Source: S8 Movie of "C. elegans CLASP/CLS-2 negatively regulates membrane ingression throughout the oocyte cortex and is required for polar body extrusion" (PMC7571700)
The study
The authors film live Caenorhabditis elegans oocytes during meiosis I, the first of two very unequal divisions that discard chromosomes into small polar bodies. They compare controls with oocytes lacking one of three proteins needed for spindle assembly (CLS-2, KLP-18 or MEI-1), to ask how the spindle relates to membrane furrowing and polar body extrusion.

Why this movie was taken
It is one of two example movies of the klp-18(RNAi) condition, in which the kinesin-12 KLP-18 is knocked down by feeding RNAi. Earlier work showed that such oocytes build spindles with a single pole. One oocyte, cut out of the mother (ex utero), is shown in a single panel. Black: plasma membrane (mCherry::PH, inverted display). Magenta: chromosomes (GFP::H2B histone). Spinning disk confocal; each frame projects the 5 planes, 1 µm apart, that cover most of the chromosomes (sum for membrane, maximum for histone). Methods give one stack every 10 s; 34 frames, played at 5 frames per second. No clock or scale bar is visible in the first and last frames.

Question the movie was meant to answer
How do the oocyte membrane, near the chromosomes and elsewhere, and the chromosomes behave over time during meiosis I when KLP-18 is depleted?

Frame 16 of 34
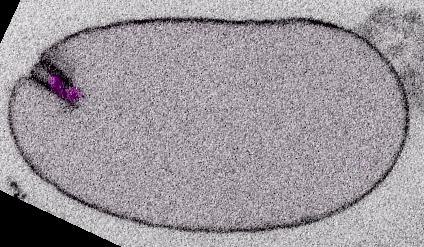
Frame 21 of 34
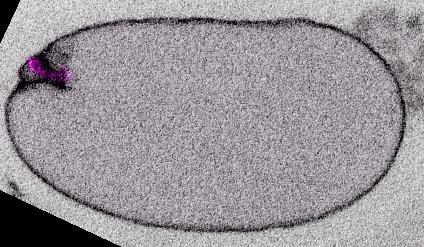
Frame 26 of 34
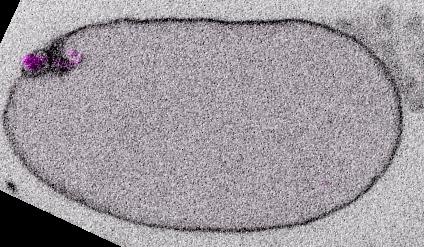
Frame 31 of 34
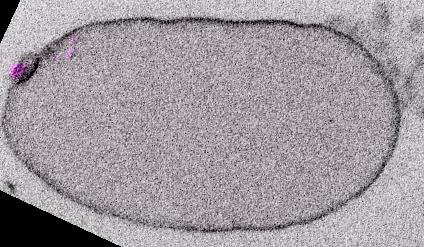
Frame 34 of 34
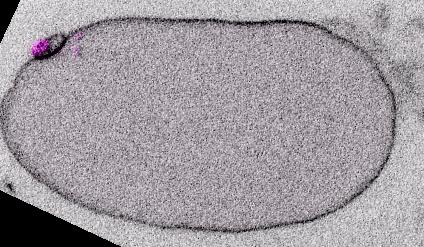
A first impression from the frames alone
Membrane closure appears to divide one connected chromatin mass, unequally. Frames: the dumbbell thins (21-25), a dense mCherry::PH band swings between the lobes (23-26), weak histone signal still runs through the neck (about 27-28), then none is clear by 30. No chromosome-free midzone appears before closure. Known: furrows normally close between separating sets, and a one-poled spindle should not make two opposed groups. Inference: the constricting neck squeezed, sorted or cut chromatin. Cutting is unproven because dense membrane can hide a fine bridge.

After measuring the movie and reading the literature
Closing membrane accompanies splitting of unseparated egg chromosomes
In one filmed worm egg that should be unable to pull its chromosomes apart, a single connected clump is stretched through the closing polar-body neck and ends up split, mostly outside with a few faint pieces left in the egg, but whether the membrane did the splitting is untested and a second filmed egg argues against final closure as the cause.

What would settle cause is missing: no tubulin, pole, midzone or full-depth histone imaging accompanies these oocytes. The one check available, order of events in the sister movie, went against final closure as a general cause.

An oocyte normally separates its chromosomes and then closes a membrane ring between them. Worm oocytes lacking kinesin-12/KLP-18 make a one-poled spindle, so no two sets should exist. The first reader saw the closing neck divide one connected clump.

In S8 (one oocyte) that description holds. The chromatin is one compact mass until frame 10, with membrane already flanking it. It stretches along the furrow tube from 24-28 px to 61 px at frame 22 and 75 px at frame 26. Signal is continuous through frame 22, thins from 23, and is not visible at frames 30-32; correcting for dark membrane gives the same result. A dense mass ends outside and two or three faint pieces inside.

Limits: total signal falls by about half, so unequal shares are not DNA amounts. Neck signal reappears at frames 33-34, beside an inner piece. The neck index also reads up to 0.48 between the separate sets of control S3 when they lie 21-23 px apart, so the faint late bridge in S8 is weak evidence. A thin bridge could hide under membrane and compression.

Does the membrane do the dividing? S8 fits, and control S3 differs, with sets apart before any furrow. S7, the other klp-18 membrane movie, also ends as two groups (2 of 2), but roughly equal, two-lobed before dark membrane lies at its waist, and with a gap from frame 16-17, many frames before the neck looks closed. Connection until closure is therefore 1 of 2. Early squeezing by the ring and residual spindle activity both remain; reviewers raised partial knockdown and a late midzone.

Cutting DNA has no support. Published klp-18(RNAi) oocytes undergo a monopolar anaphase with separated chromosomes, so a cluster can probably be sorted unbroken.

The paper pictures this event in Fig 3F, and by eye 6 of 8 extruding klp-18 oocytes in Fig 3 and S5 end with chromatin on both sides. The text reports only pinching and extrusion. It proposes furrows pushing chromosomes apart for cls-2 and says klp-18 oocytes never segregate. S13 and Fig 6 were not opened.

So: a real event, pictured but not discussed for this condition, and a modest extension of the authors' own idea. Ring-assisted sorting 50%, residual spindle separation 38%.

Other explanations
1) Residual spindle-driven separation (late midzone or incomplete knockdown), with the ring only following: about 38%. For: S7 is two-lobed before membrane darkens at its waist and gaps before closure; reviewers raised partial knockdown and a late midzone; no pole marker was filmed. Against: no gap before closure in S8; authors report fully penetrant lack of segregation. 2) The neck cuts DNA: about 3%. For: signal to frame 28, then none. Against: no break marker, and the inner pieces look like separate small bodies. 3) A thin bridge persists unseen: about 6%. For: compression, neck signal at frames 33-34. Against: none seen at frames 30-32. 4) Projection or masking makes two sets look like one: about 3%. For: S3 shows a false bridge at short spacing. Against: S8 is continuous at 29 px and starts as one mass.

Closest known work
PMC7571700 (opened; source, nearest): pictures the same event (Fig 3F, S5) and proposes furrow-driven separation for cls-2. Left as new: only the description and measurement, in 1 klp-18 oocyte, of one mass staying connected until about closure while a polar body forms, and the contrast with S7. PMC4481507 (opened, passages): klp-18(RNAi) monopolar anaphase, separated chromosomes move to one pole; same condition, but the passages read concern the spindle, not membrane closure. PMC8963883 (opened, passages): monopolar spindles and return to the pole in klp-18(RNAi); individual segregation only after dynein removal. PMC10775986 (opened, passages): notes only that KLP-18 loss collapses spindles. PMC10569601 (searched for klp-18, monopolar, push, partition; no match). PMC266765 (not in the open collection, not read): the source cites this group's klp-18 work for missing oocyte pronuclei.

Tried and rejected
Masking as the whole cause of the neck fade: rejected, the corrected signal still falls to 0.03-0.06 at frames 29-30, though it removes most of the frame-26 dip and returns to 0.13-0.19 at frames 33-34. Shares as DNA content: rejected (total signal drops by about half or more). 'No chromosome-free zone before closure' as a rule for klp-18: rejected, 1 of 2 (S7). Neck index alone as proof of continuity: rejected, S3 gives a false bridge up to 0.48. Ring geometry from S15: not decisive. Literature searches for ring-driven partition: nothing closer than the source.

